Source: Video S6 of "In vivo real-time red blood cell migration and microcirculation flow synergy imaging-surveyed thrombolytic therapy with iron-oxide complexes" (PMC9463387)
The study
The authors combine label-free capillary microscopy (CM) with laser speckle imaging to follow red blood cells and blood flow in living, anaesthetised ICR mice, in a leg-vessel thrombosis model and during thrombolytic treatment.

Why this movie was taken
It is the 12 h time point of the series without thrombolytic drug. A leg vessel was exposed and wrapped for 3-5 min with filter paper soaked in 20% ferric chloride, used to induce thrombosis. There is no dye or fluorescent marker: the single greyscale panel is CM under 420 nm light with crossed polarizers, where contrast comes from light absorption by red blood cells, so blood appears dark. The camera records at 60 frames per second; the movie's playback rate, scale bar and clock are not given. The first and last frames show different fields, and the paper does not say how the view changes or which vessels are shown.

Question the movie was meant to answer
What is the state of the blood and of red blood cell movement in these vessels 12 h after ferric chloride?

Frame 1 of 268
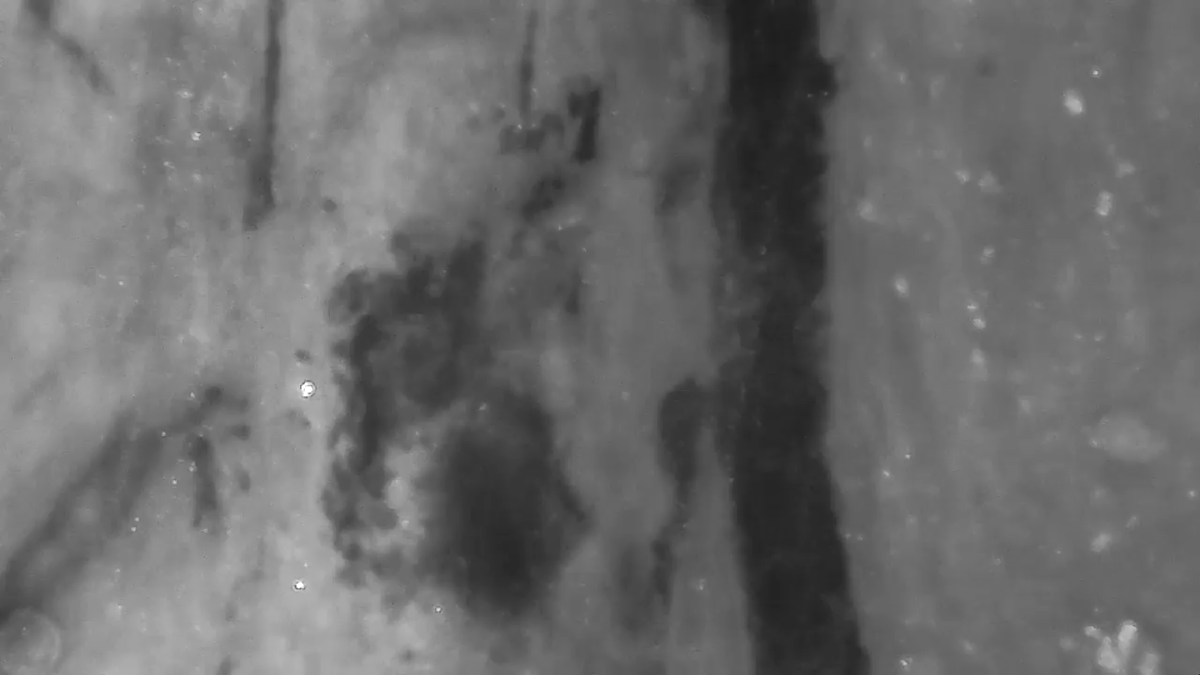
This is the microcirculation of a living mouse leg, where a wide vessel and its finer neighbours carry red blood cells through the tissue. Haemoglobin absorbs 420 nm light strongly, so packed red cells look dark, while plasma, platelets and fibrin are nearly invisible. Normally, intact endothelium resists clotting, and red cells move in continuous columns that deliver oxygen. In other work, ferric chloride strips the endothelium by oxidative injury, possibly with help from lysed red cells (PMC4116643), after which platelets, thrombin and fibrin build a clot that traps red cells. The movie asks whether blood still moves 12 h later, without a thrombolytic drug.

The wide vessel is still filled with red cells along its whole visible length, so it has not emptied, but one frame cannot tell flowing blood from a stagnant or clotted column. The small vessels look abnormal: their red cell columns end abruptly or break into short segments, which suggests interrupted perfusion, although a vessel leaving the focal plane would look similar. Between them, blood forms ragged, clumped patches without a clear vessel outline. These are probably red cells that leaked from damaged vessels, perhaps clotted, though distended, thrombosed segments remain possible. Whether individual cells shift within the columns will be the test.

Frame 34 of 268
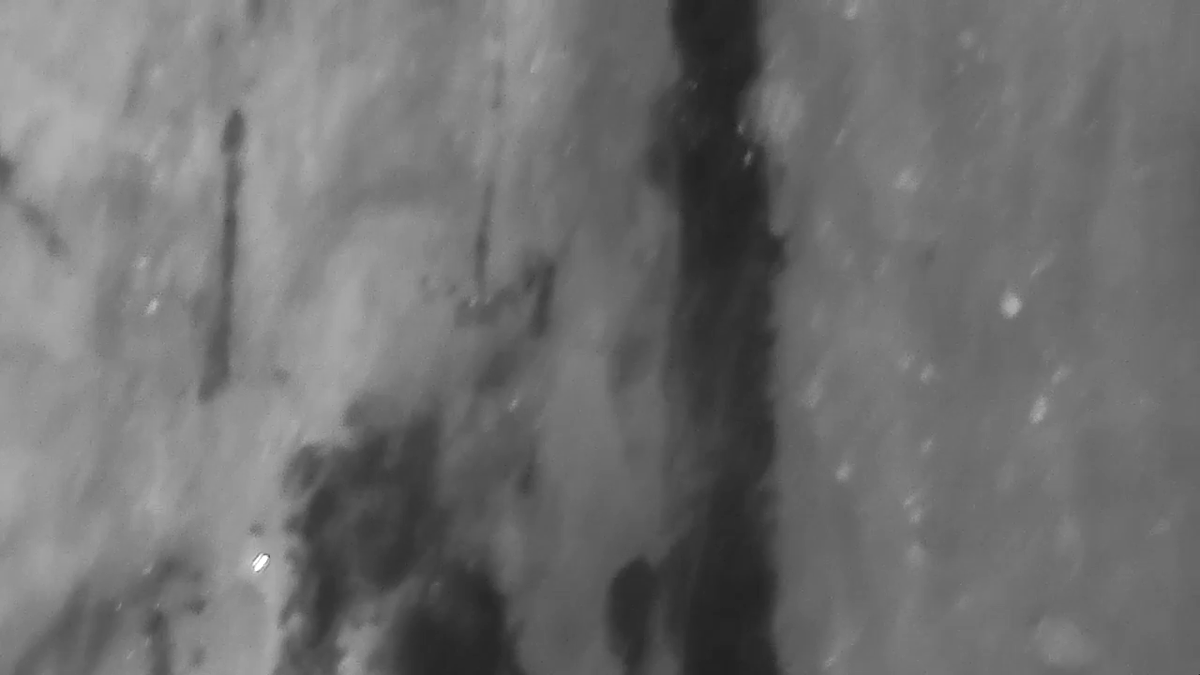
Neither the extravascular-looking blood nor the small-vessel columns move through the tissue, and blood in the wide vessel also looks stationary. While the view is nearly steady, the clumped patches keep their ragged outlines and the broken columns keep their ends. When the field then slides along the leg, patches, columns and wide-vessel wall all shift together, so this displacement is not blood flow. Circulating cells would change these outlines within a fraction of a second. The study's 6 h recording of this site shows the same patches and columns, so they are probably old, clotted or leaked blood.

The slide also reveals the far end of one small column, now an isolated segment of packed red cells with a blunt, swollen head and a broad, abrupt lower end. That fits a stalled plug with red-cell-poor plasma on either side, although the vessel could dip out of focus. Its thinner neighbour holds a sparse, broken line of red cells.

The wide vessel remains filled, and the faint mottling inside it keeps its place against the wall through the steady stretch. In the study's recording before ferric chloride, such mottling in a wide vessel changes from one frame to the next, so the visible blood here is probably standing. Deeper blood is hidden by absorption.

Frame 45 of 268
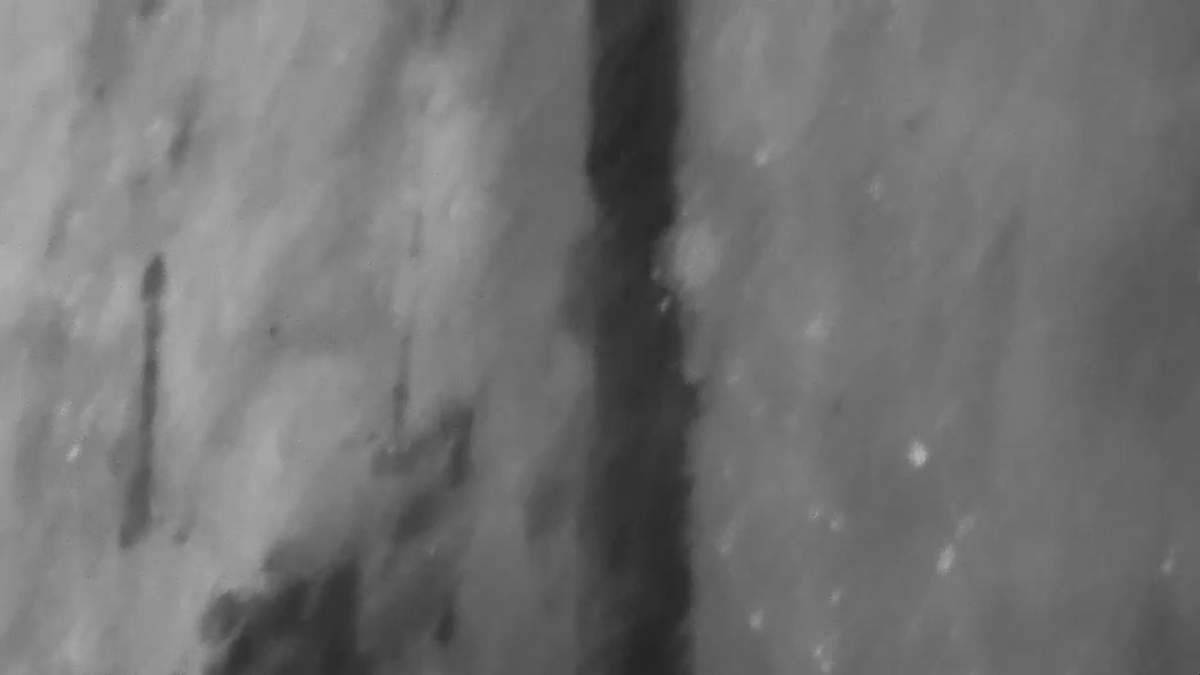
The stalled pattern holds: red cells in the small columns show no net advance, and nothing here suggests that perfusion is returning. The isolated plug keeps its length, its blunt, swollen upper end and its broad lower end while the field slides further along the leg. A short, faint fragment lies roughly in line beyond it, and the gap between them does not close. This fits trapped red cells separated by cell-poor plasma or fibrin, although a vessel weaving out of focus could also leave such gaps. The ragged blood patches keep their outlines as well, supporting leaked or clotted blood.

The newly exposed stretch of the wide vessel is also filled, so no empty or interrupted section has appeared. Its side bulge and the notches in its edge stay fixed relative to the neighbouring tissue, as expected of wall structure or adherent blood. The slide is too fast to retest movement inside the lumen, but nothing contradicts the standing blood seen while the view was steady.

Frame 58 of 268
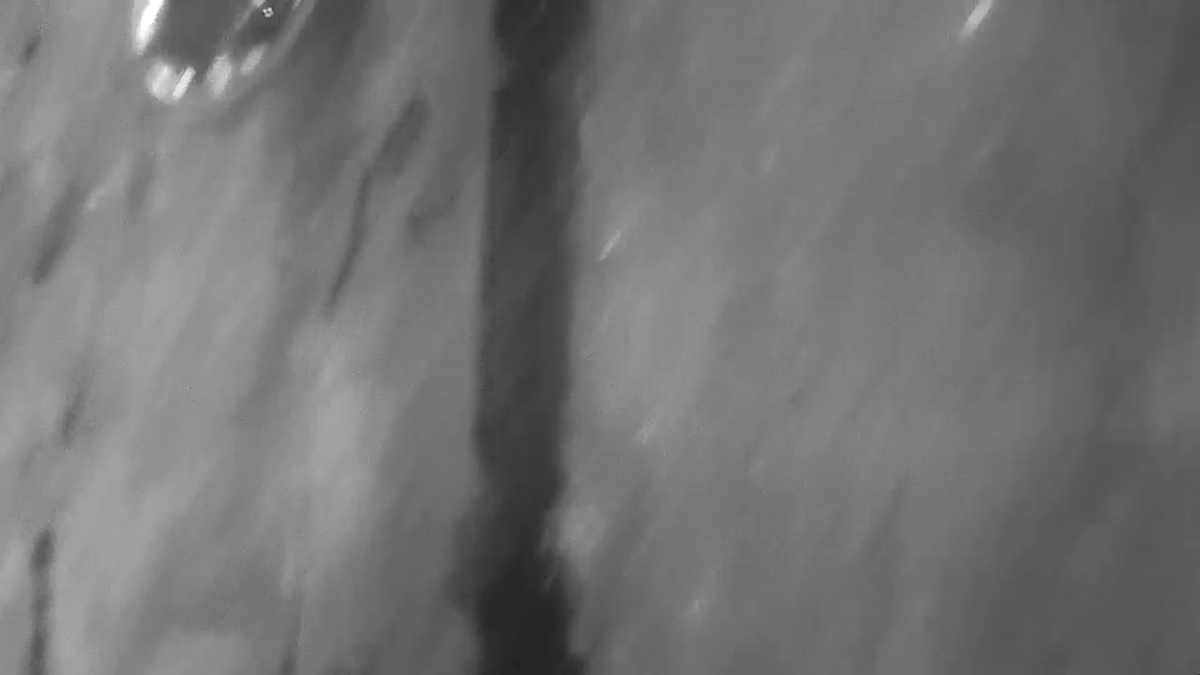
Blood in the small vessels still looks stalled, and the newly exposed tissue shows the same interruption further along the leg. In the steadiest moment, another fine vessel holds a thin, slanting strand of red cells with a separate, lumpy patch above it, beside a short, hooked segment. All keep their shape and ends, then shift with the tissue, so their red cells are probably trapped rather than circulating. The later slide smears strand and patch into what looks like one column. The original plug also keeps its blunt end.

Few ragged blood patches appear here as the earlier ones leave the view, so leakage or clotting was probably focal, whereas broken columns extend further.

The wide vessel remains filled, with its notch and bulge fixed to the wall. It looks paler above the bulge, but part of that stretch was darker earlier, so changed lighting or focus could explain this without red cell loss. Faint mottling inside shows no traceable streaming, but this stretch moves too fast for a firm test.

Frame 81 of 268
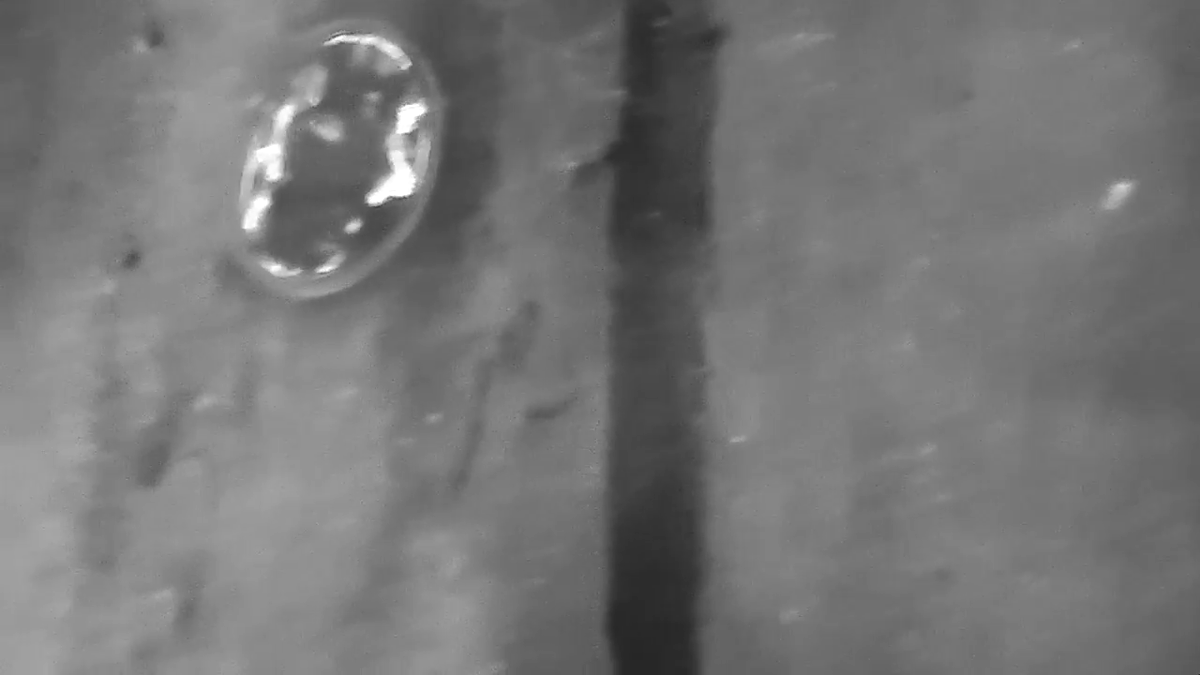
The small vessels still hold stationary red cells, with no sign of reperfusion. During the steadiest stretch, the hooked segment keeps both its limbs, and the red cells beside it neither advance nor fill the gaps. The lumpy patch stays separate from the thin strand below it. Such fragments fit clumped red cells separated by cell-poor plasma or fibrin, although a tortuous vessel crossing the focal plane is still possible. The hook's upright limb fades only as the field slides sideways, so blur explains this better than clearance.

The wide vessel's newly exposed stretch is also filled, with short, dark stubs on both sides that stay fixed to its wall. They are probably side branches holding red cells near their junctions, or adherent blood. The vessel's darker stretch stays low in the view while the tissue moves through it, so lighting, rather than a red cell front, probably makes it. I still see no traceable streaming inside.

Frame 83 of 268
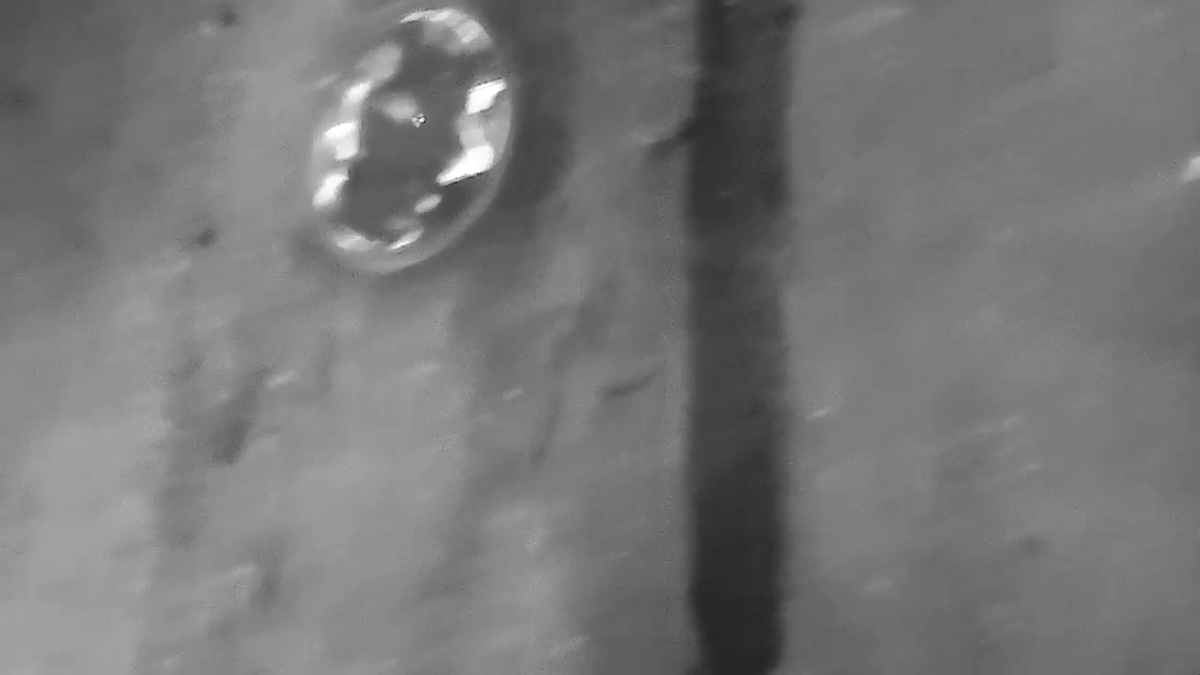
The stalled red cells show no advance over these two frames, and the blood pattern has not changed. The lumpy patch, its thin strand and the hook's lower limb keep their spacing while the whole field slides, along with the stub on the wide vessel's wall. The patch, the strand and the hook's upright limb look faint, but the lower limb, which lies almost along the direction of the slide, stays distinct. Motion blur would do exactly this, so the fading is not evidence of red cells clearing.

The wide vessel remains filled, and the faint boundary between its darker upper stretch and the paler blood below travels with the wall. It may therefore reflect a fixed difference in vessel depth, overlying tissue or red cell packing rather than an advancing column. So brief an interval, with the tissue moving, cannot show whether blood flows in this vessel.

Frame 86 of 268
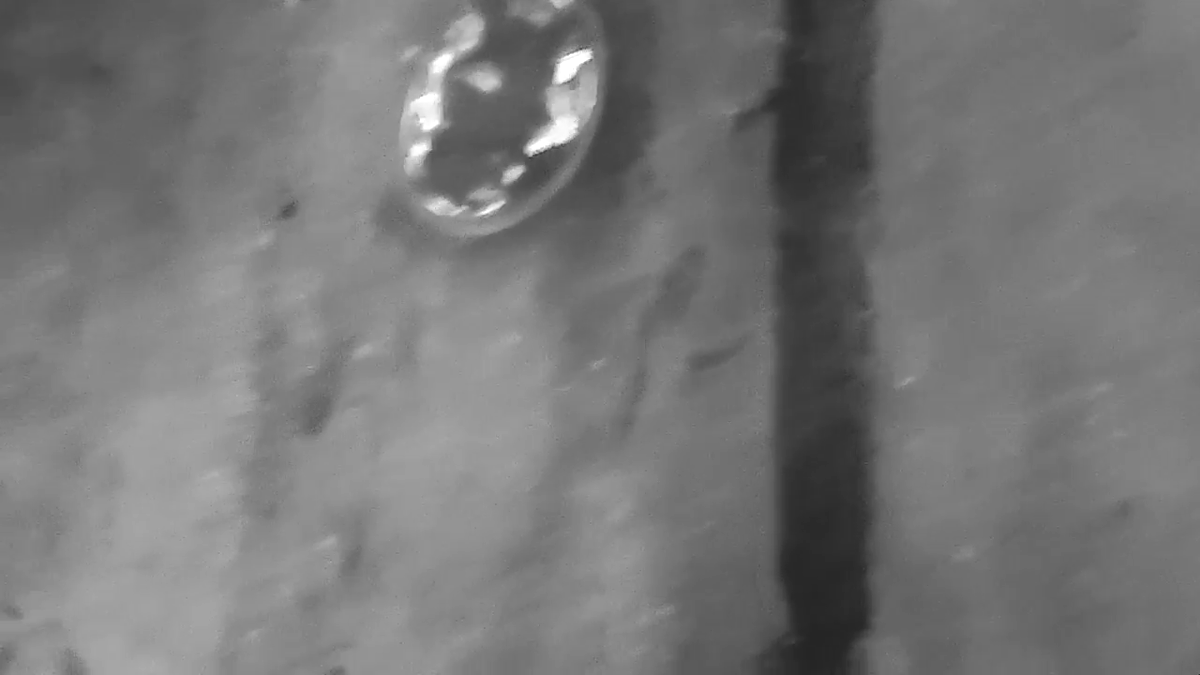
The trapped red cells have stayed in place, and the fading is now better explained: the lumpy patch and its thin strand become distinct again within one frame, in their former positions beside the hook's lower limb, then soften as the slide continues. Blood that had cleared would not be expected to return so quickly to the same outlines, so motion blur hid these cells. At its sharpest, the strand runs up almost to the patch's lower end, so both may belong to one small vessel, with densely packed cells above and a thinner file below. Clumped red cells in stalled plasma would produce this, as would a vessel changing width or depth.

The wide vessel remains filled, and the stub on its wall keeps its shape and attachment, as expected of a side branch or adherent blood. More of a dark flare at its lower edge comes into view, possibly another branch junction. I still cannot trace cells along the lumen, and the slide is too fast to test this stretch.

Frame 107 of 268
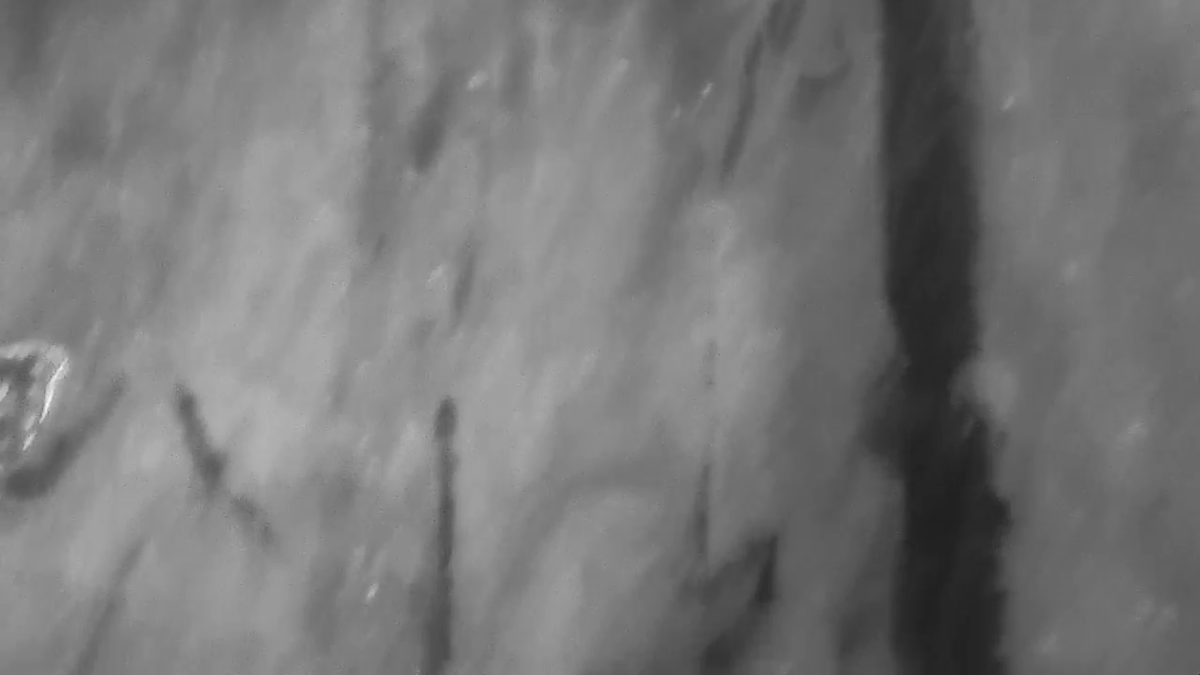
The small vessels still hold stalled red cells, and the slide now offers a useful repeat test. The blunt-headed column, the faint fragment in line beyond its head and the sparse broken file beside it match the plug and neighbour seen earlier, so the view is returning to them. The plug has neither advanced nor closed its gap, which points to trapped cells in standing plasma or clot rather than slow circulation.

While the field is almost steady, the patch and strand keep their places, and both limbs of the hook are visible again.

The wide vessel remains filled past its bulge, where its lumen looks narrowed beside a pale, rounded mass and its edge turns ragged. That mass could be fat or overlying tissue, or platelet- and fibrin-rich clot; contrast alone cannot decide. I still trace no streaming inside.

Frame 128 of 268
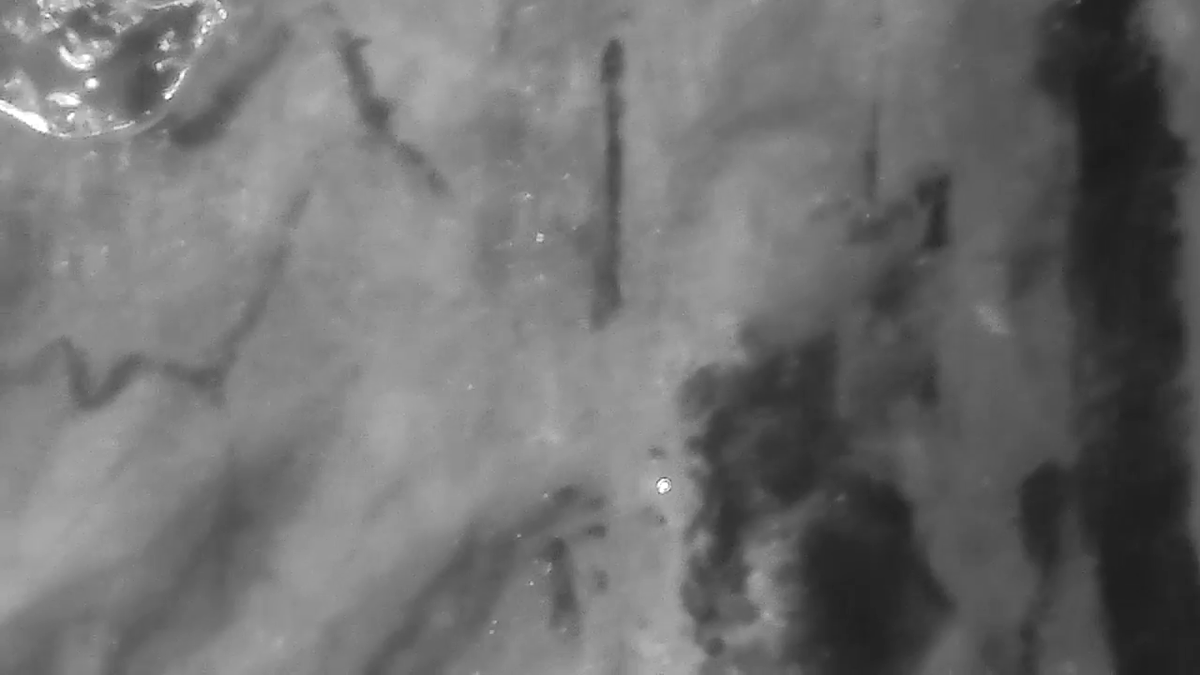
Blood in the small vessels remains stalled, and the view has returned to the ragged patches beside the plug, strengthening the repeat test. While the field is almost steady, these patches keep their lobed outlines and paler interior, and then shift with the tissue. Small dark clumps around their margins also stay put, which fits clotted or leaked red cells better than blood circulating through a channel.

The plug keeps its length to within about 2% of the first pass, with its swollen head and broad, slightly flared lower end both visible. Red cell packing stops abruptly at that end, unless the vessel dips out of focus. By contrast, a kinked fine vessel holds a nearly continuous, thin red cell file, so interruption is not uniform, but I see no advance along it.

The wide vessel passes the same test. Beside the dark lobe, its internal mottling has the same pattern, in the same place against the wall, as at the start of the movie. Streaming blood would have replaced it, so at least the blood near the visible wall is standing or clotted. The ragged edge and the lobe, perhaps a side branch or leaked blood, also travel with the wall.

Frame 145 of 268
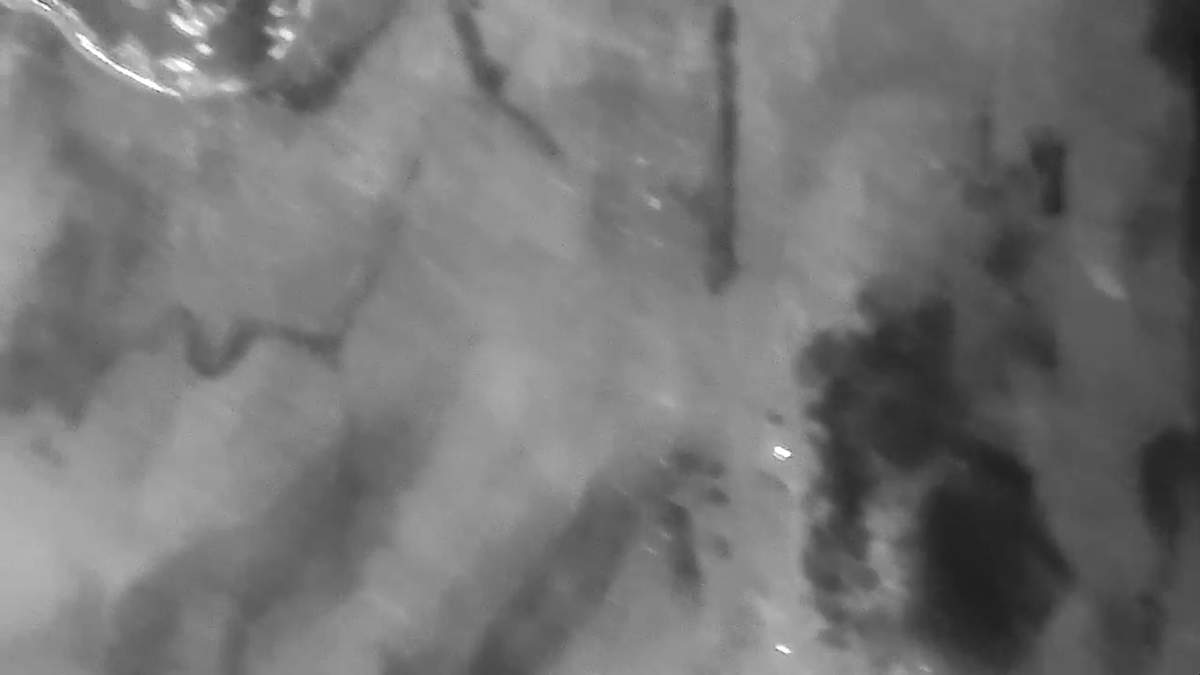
The pooled blood beside the wide vessel stays put, and its far border comes back into view unchanged: as at the start, the darker lobe closes off in a rounded, pointed-sided margin instead of continuing as a vessel. This supports leaked, clotted blood more than a distended thrombosed segment, though a connection below the focal plane remains possible. While the field is nearly steady, the lobes, the paler cleft between them and the small marginal clumps keep their arrangement, then all shift with the tissue, so red cells are neither streaming through nor visibly spreading outward.

The plug's lower end still stops abruptly at the same distance from the pool, and the kinked vessel's thin file keeps its bends without visible advance. That file now leads toward a newly exposed, diffuse dark area, perhaps deeper or leaked blood, although shaded muscle could look similar. The late softening of fine vessels is motion blur, not clearance. The wide vessel has nearly left the view, so its flow goes untested here.

